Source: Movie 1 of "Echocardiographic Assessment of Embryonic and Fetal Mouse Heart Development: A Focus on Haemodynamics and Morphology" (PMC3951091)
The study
The authors use high-frequency ultrasound (30 MHz, Vevo 770, axial resolution 55 µm) through the abdomen of isoflurane-sedated pregnant wild-type mice (Swiss/129Sv background) to record heart structure and blood flow in the embryos and fetuses at 12.5, 14.5 and 17.5 days after conception (dpc).

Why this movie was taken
It gives representative examples of the imaging. After a title card, it should show greyscale B-mode loops in four-chamber view at 12.5, 14.5 and 17.5 dpc; the order is inferred from the caption, and the last frame is marked 17.5 dpc. There is no stain or fluorescent marker: brightness is echo strength. Printed labels in the last frame are LA and RA (left and right atrium) and LV and RV (left and right ventricle). Rulers run along the top and right edges (right one in mm). Frame interval and playback speed are not stated, and no clock is visible in the frames supplied.

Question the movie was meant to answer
What can be seen of the heart's structure and motion in the living embryo or fetus at each of these stages?

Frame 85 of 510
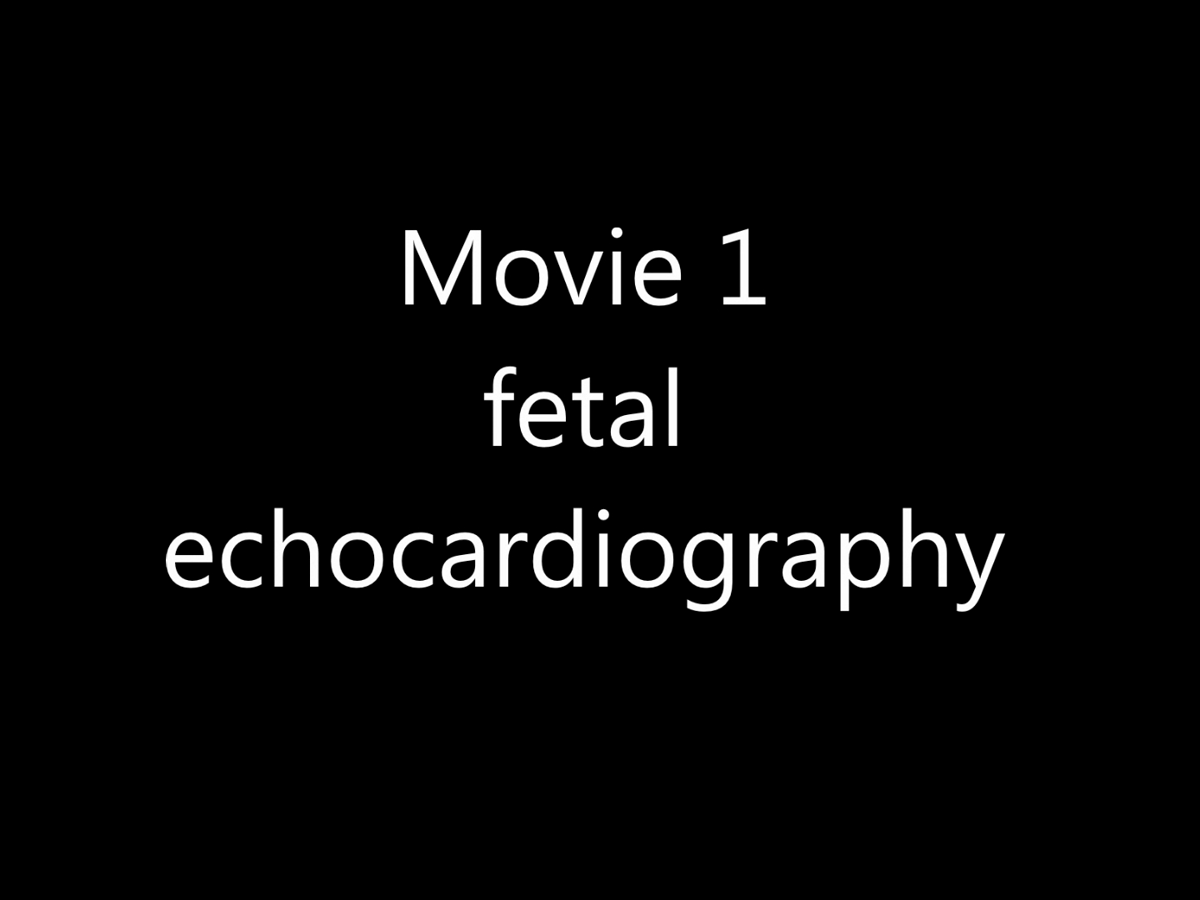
The system is the mouse heart as it finishes building itself while already pumping. Cardiomyocytes in the atria contract first and fill the ventricles, whose walls then eject blood toward the body and placenta; endocardial cushions at the chamber junctions mature into valves that limit backflow. Because the placenta, not the lungs, oxygenates the blood, the two sides work largely in parallel, linked by shunts at the foramen ovale and ductus arteriosus. From other work in mice, the ventricles still communicate at 12.5 dpc; the opening is present in nearly all early 14.5 dpc hearts and closes by the end of that day (PMC5603791). The compact layer of the ventricular walls also thickens over this period.

The ultrasound loops should probe how much of this chamber structure and wall motion can be resolved in utero at each age. Contrast will come only from echo strength, and blood may itself be echogenic, since embryonic red cells are large and at first nucleated. Maternal isoflurane can also slow the fetal heart, so its rhythm may not be fully at rest.

The heart's present state is unknown: this frame carries only the title "fetal echocardiography", with no tissue, so it gives no evidence yet of beating, septation or stage.

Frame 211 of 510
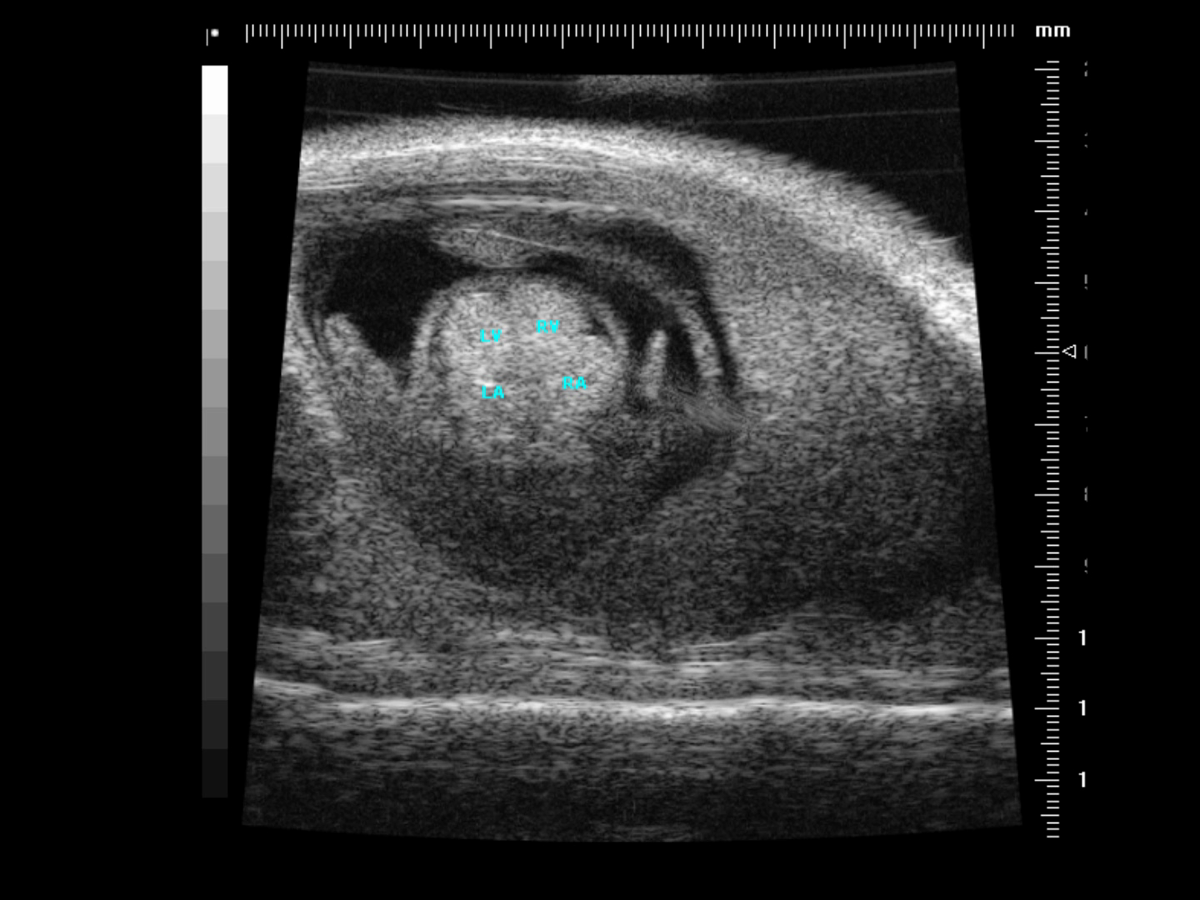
The embryonic heart now appears as a four-chambered organ filling the front of the thorax, with the labelled ventricles toward the ventral chest wall and the atria behind them. This is probably the 12.5 dpc embryo, judging from the expected order, since no stage is printed here. Blood and myocardium together form one bright, granular mass about 2.5 mm across, which supports the earlier suggestion that the blood is echogenic, probably because many circulating red cells are still large, nucleated primitive erythroblasts. Such bright blood hides the septa and valves, so this view cannot show whether the ventricular septum has closed. A shallow apical notch between LV and RV probably marks the interventricular groove.

A thin body wall arches over the heart, with a narrow dark rim between them that is probably pericardial fluid. Echo-free amniotic fluid surrounds the embryo and outlines projections that are probably limbs. A single heart image cannot establish beating or its phase.

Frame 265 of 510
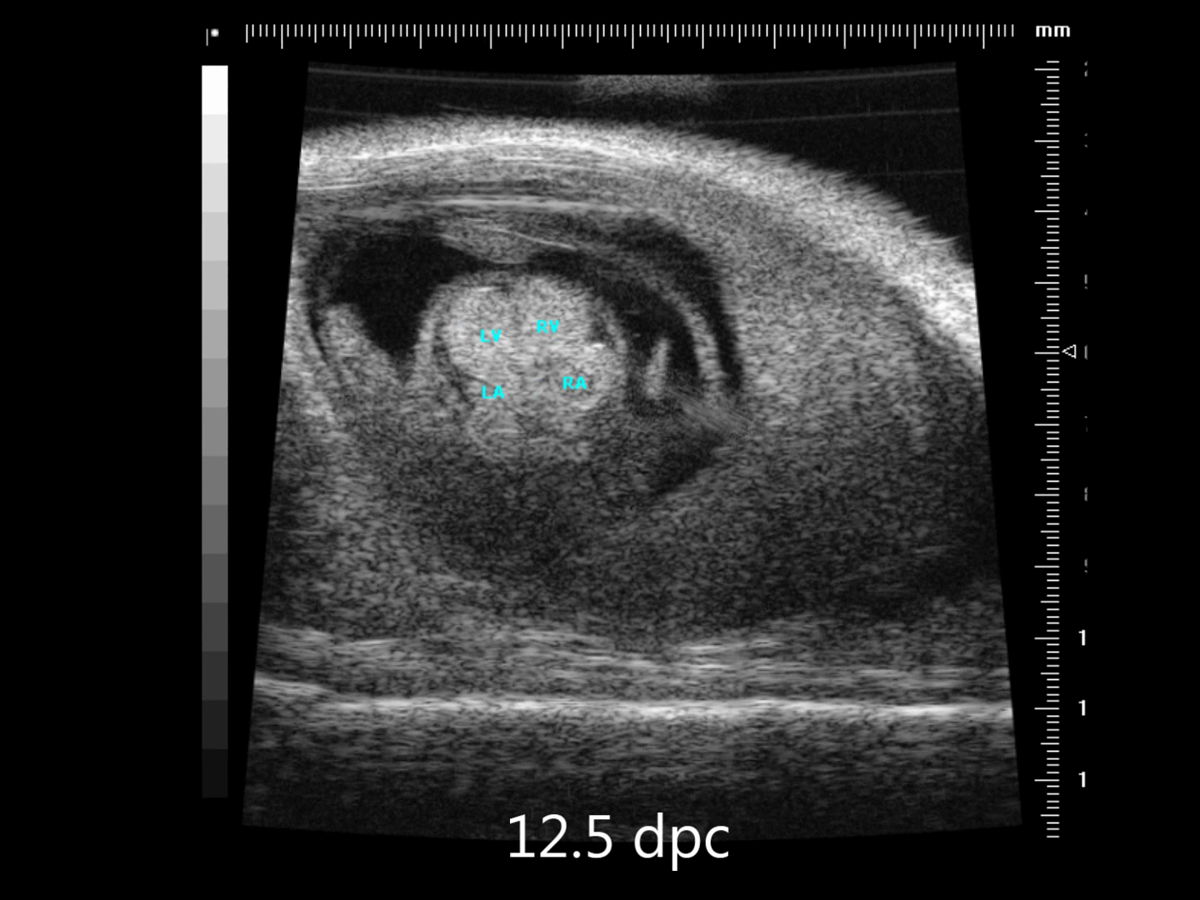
The 12.5 dpc heart is beating, with atria and ventricles emptying in alternation, and the printed age now confirms the stage inferred earlier. The right side shows this best. As the right ventricle draws inward, the right atrium swells gradually until its roof has risen about 0.4 mm, and dark pericardial fluid fills the groove between them. Both then hold still for several frames, until the atrium empties within about three frames and the ventricle expands to nearly close the groove. This cycle repeats every 14-15 frames, so it is a regular beat rather than growth.

The heart is now at the end of one such emptying, with the right ventricle full. The ventricle stays small until this step and begins narrowing soon after it, so atrial contraction probably supplies most of its filling; early passive filling is either small or merged with it. The left ventricle also narrows when the right does, opening a dark rim along its outer wall, so the ventricles contract roughly together.

A slightly dimmer strip below the interventricular notch returns at contraction, perhaps septal muscle as blood leaves, but it cannot show whether the septum is closed. Valves stay hidden and the rate is unknown without a time scale. The neighbouring projection changes profile briefly every 27 frames, out of step with the heart, which suggests maternal breathing.

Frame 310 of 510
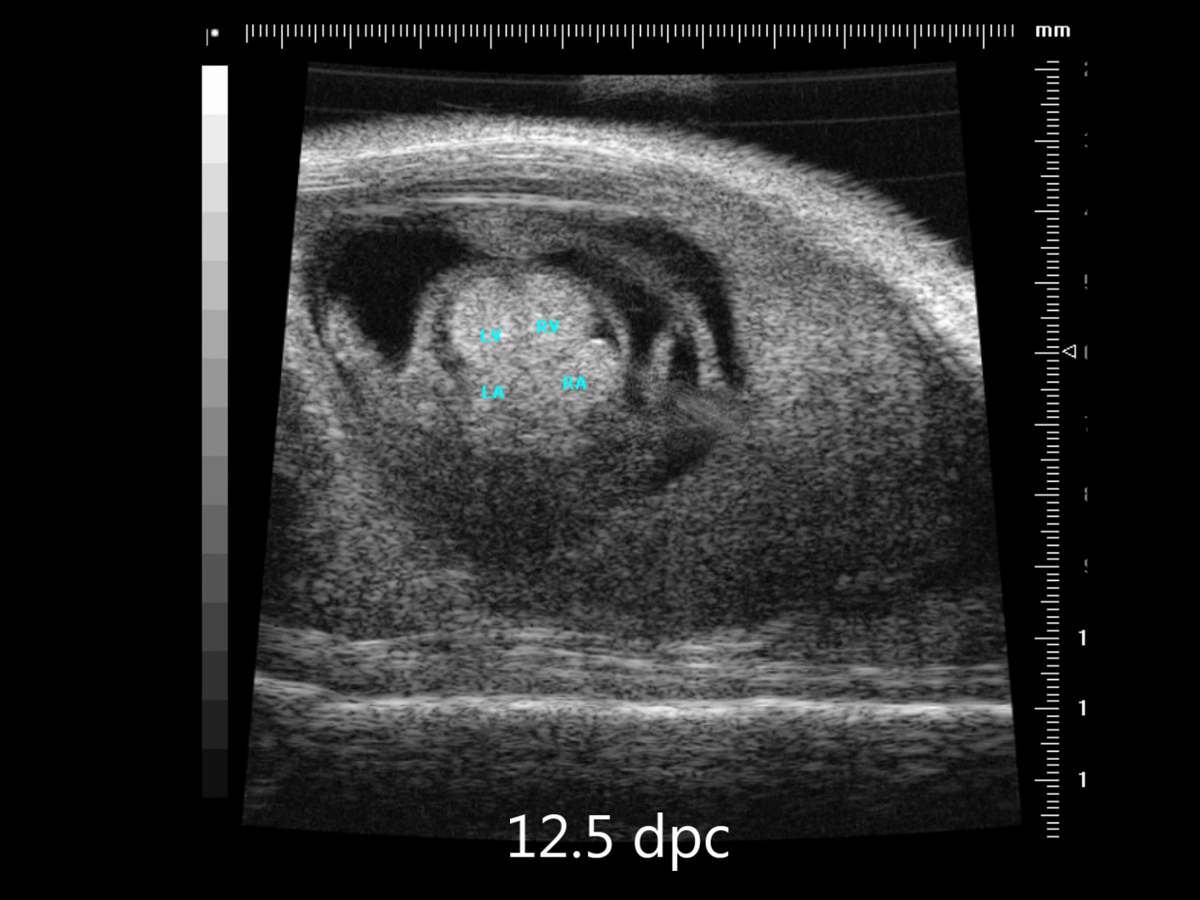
The 12.5 dpc heart keeps pumping with a steady pattern: it passes through three more contracted states of similar extent, with refilling between them, and is now filled again. Each right atrial emptying again takes about three frames and comes 14-15 frames after the last, with no missed or extra beat. Atrial and ventricular activation therefore remain coordinated, although the rate is still unknown.

The left side now shows the same exchange as the right. As the left ventricle narrows, a small rounded bulge, probably the left atrium, appears below its outer wall, while the right atrial roof rises toward the chest wall. The bulge is sharpest when another brief body shift, probably a maternal breath, moves the heart through the imaging plane, but it also returns without one. Atrial filling and shifting pericardial fluid probably take up much of the space the contracting ventricles give up, and ventricular contraction may help draw venous blood into the relaxing atria.

The interventricular notch remains visible at filling, but says nothing about closure of the septum inside. The neighbouring projection, earlier called a limb, now looks like a thin-walled arch around fluid, so a folded extraembryonic membrane is also possible.

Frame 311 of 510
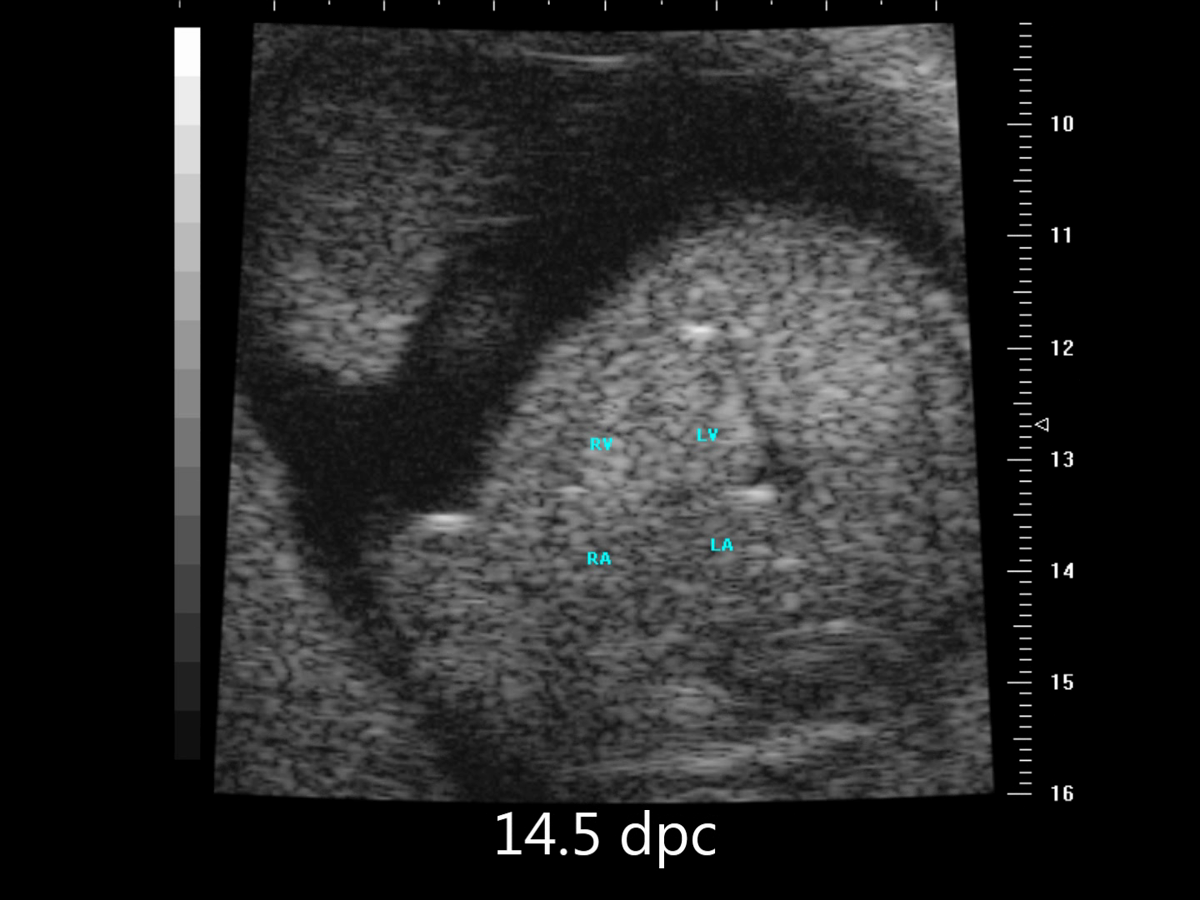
The movie now moves to a different, older fetus at 14.5 dpc, so the differences from the last frame are not change within one heart. The right and left labels have swapped sides, which reflects how this fetus lies rather than reversed heart looping.

In other mice the opening between the ventricles closes during this very day of development, while the compact layer of the ventricular walls nearly doubles in thickness (PMC5603791). This fetus could therefore fall on either side of septal closure, and the frame cannot decide: blood, myocardium and much of the surrounding thorax return similar speckle, leaving no septum or valve leaflets distinct. The broad fluid rim that outlined the 12.5 dpc heart is gone. Only a narrow dark cleft remains beside the left ventricle, probably pericardial space, with denser tissue of uncertain identity (chest wall, lung or liver) beyond it. The heart may now fit more snugly in a thicker thorax, though plane, cardiac phase and gain could also contribute.

The rounded trunk borders dark, probably amniotic, fluid. Beating here needs later frames.

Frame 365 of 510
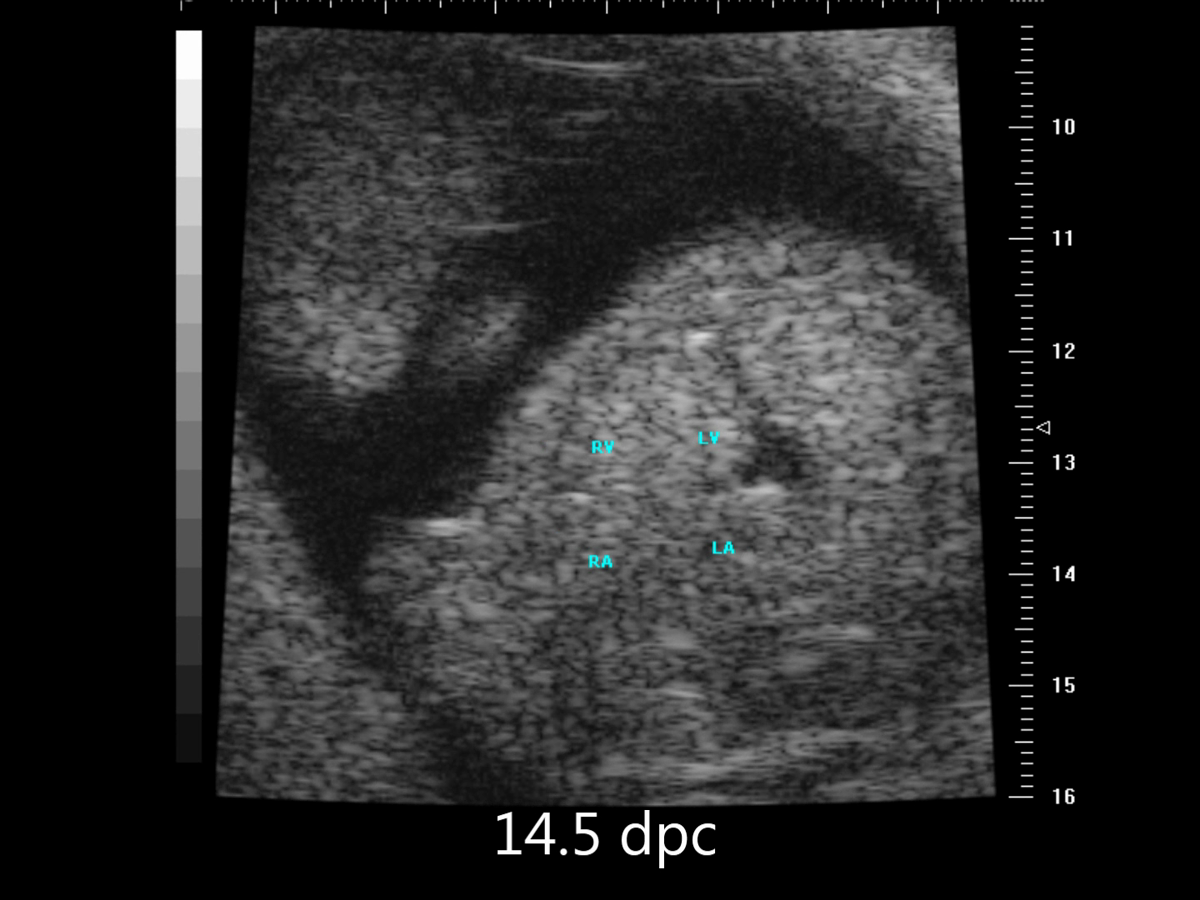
The 14.5 dpc heart is beating, and is now near the end of a ventricular contraction. A bright echo near the right atrioventricular junction gives the beat its direction: it moves toward the ventricular apex over several frames, stays there for several more, then returns about 0.4-0.5 mm toward the right atrium within a few frames. Two such returns, about 31 frames apart, have occurred in this interval, and the echo now lies near the apex again.

The left side follows the same beat. While the junction is apexward, the cleft beside the left ventricle opens into a dark triangular pocket near the left atrioventricular junction; after the second return it shrinks, and it is now near its widest. Pericardial fluid probably fills the groove as the ventricle draws inward, so the snug fit noted earlier partly reflects the phase of the beat. Shortening ventricular muscle probably pulls the junction apexward, enlarging the atrium as the ventricle empties.

Early in the interval the cleft vanished completely and the small lobe in the amniotic fluid, possibly a limb, faded while the trunk shifted. The heart was refilling then, but maternal breathing or fetal movement probably added to the loss. The junctional echo may be cushion-derived valve tissue or fibrous tissue; more than one reflector contributes, and leaflets, septum and atrial walls remain unresolved.

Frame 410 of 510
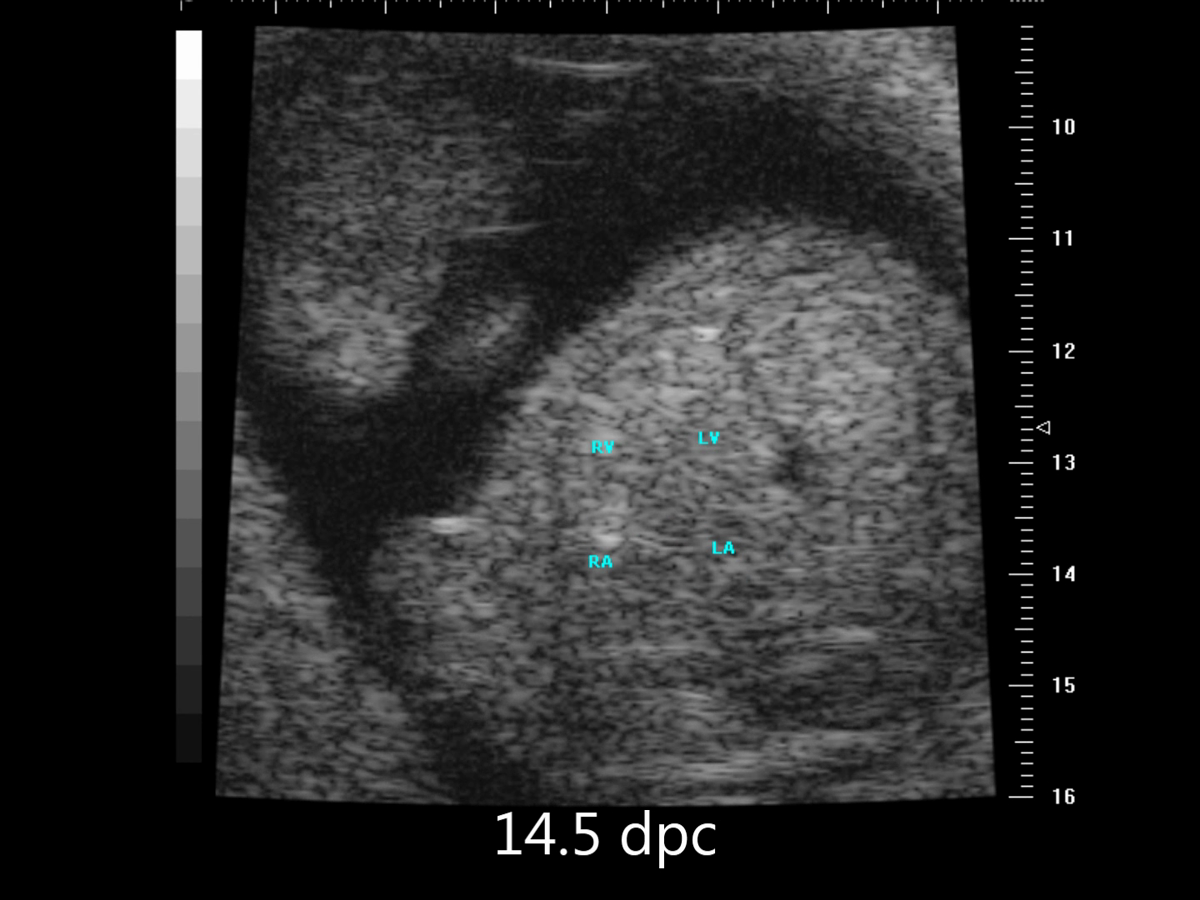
The 14.5 dpc heart is now refilling after another contraction, having already refilled once earlier in this interval. The right junctional echo made two more swift returns toward the right atrium, again about 31 frames apart, and the second is happening now; the echo lies about 0.4 mm nearer the atrium than during contraction, and the cleft beside the left ventricle is shrinking. The body-wall echo beside it moves less than 0.1 mm, so this is motion of the heart itself.

The rise toward the apex is gradual and followed by a hold, whereas the return is abrupt. In human fetuses, atrial contraction lifts the atrioventricular plane away from the apex just before ventricular contraction pulls it down (PMC3751897). The abrupt return therefore probably includes atrial contraction filling the ventricle, as inferred at 12.5 dpc, although ventricular recoil could contribute and no atrial wall can be seen to confirm it. Separate echoes overlap during the swing, and no leaflet opening is resolved.

The trunk also shifted once and returned, as the neighbouring lobe faded and reappeared about 70 frames after its first disappearance. That interval is more than twice the heartbeat, which separates the body movement from the beat and fits maternal breathing.

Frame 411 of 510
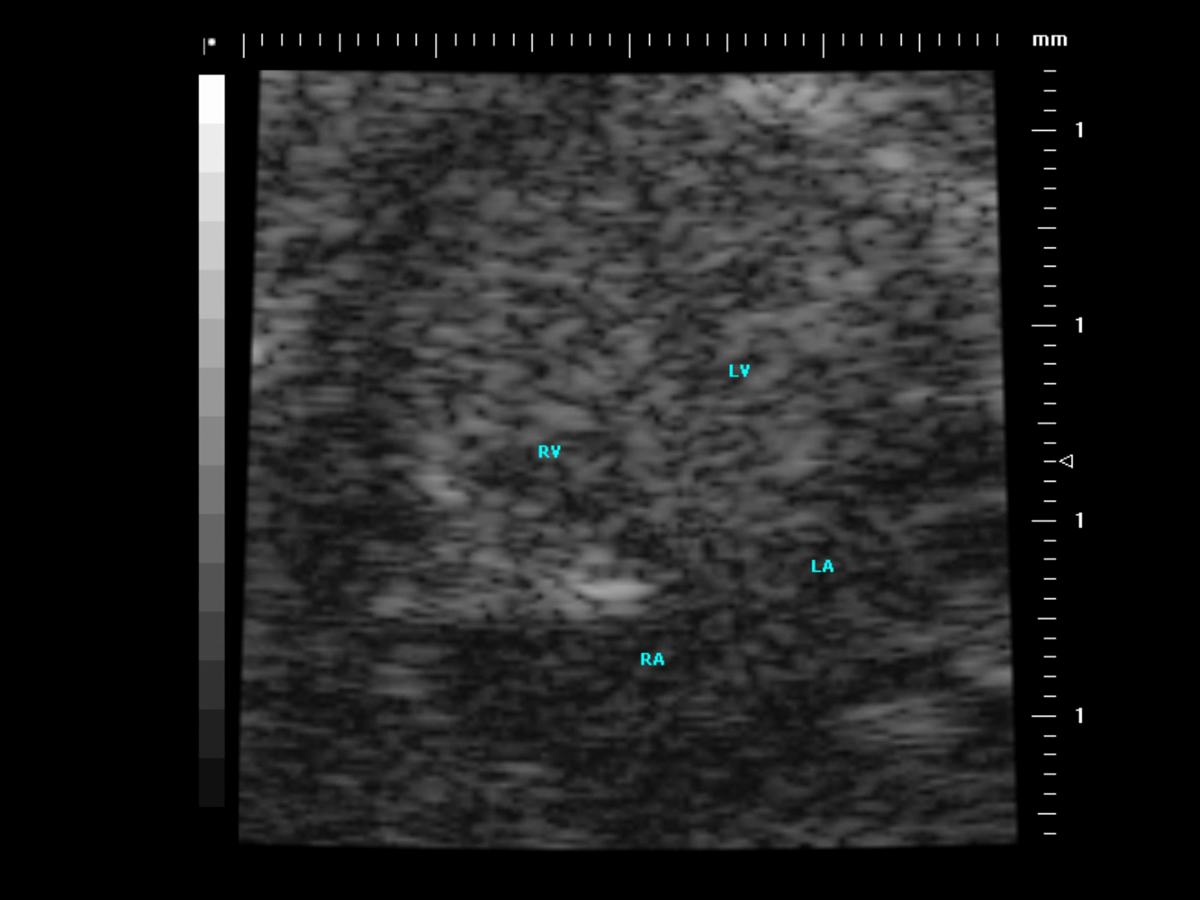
The movie now turns to a third fetus, probably at 17.5 dpc given the expected order, so differences from the 14.5 dpc heart are not change within one animal. From other work in mice, the heart is by now septated and its walls are largely compacted, while the foramen ovale and ductus still let blood bypass the lungs.

The heart and surrounding thorax fill a field only about 4 mm deep, magnified roughly 1.75-fold over the last view, so the missing amniotic fluid does not show that it has diminished. A strong echo lies between RV and RA, probably from right atrioventricular valve or fibrous junction tissue, though no leaflet is distinct. Beyond it the atrial region is darker, perhaps from less echogenic blood as enucleated red cells predominate, but shadowing or lower gain could do the same.

A faint dark band beside the right ventricle may mark its outer border. The septum is still not traceable, and one view cannot show beating.

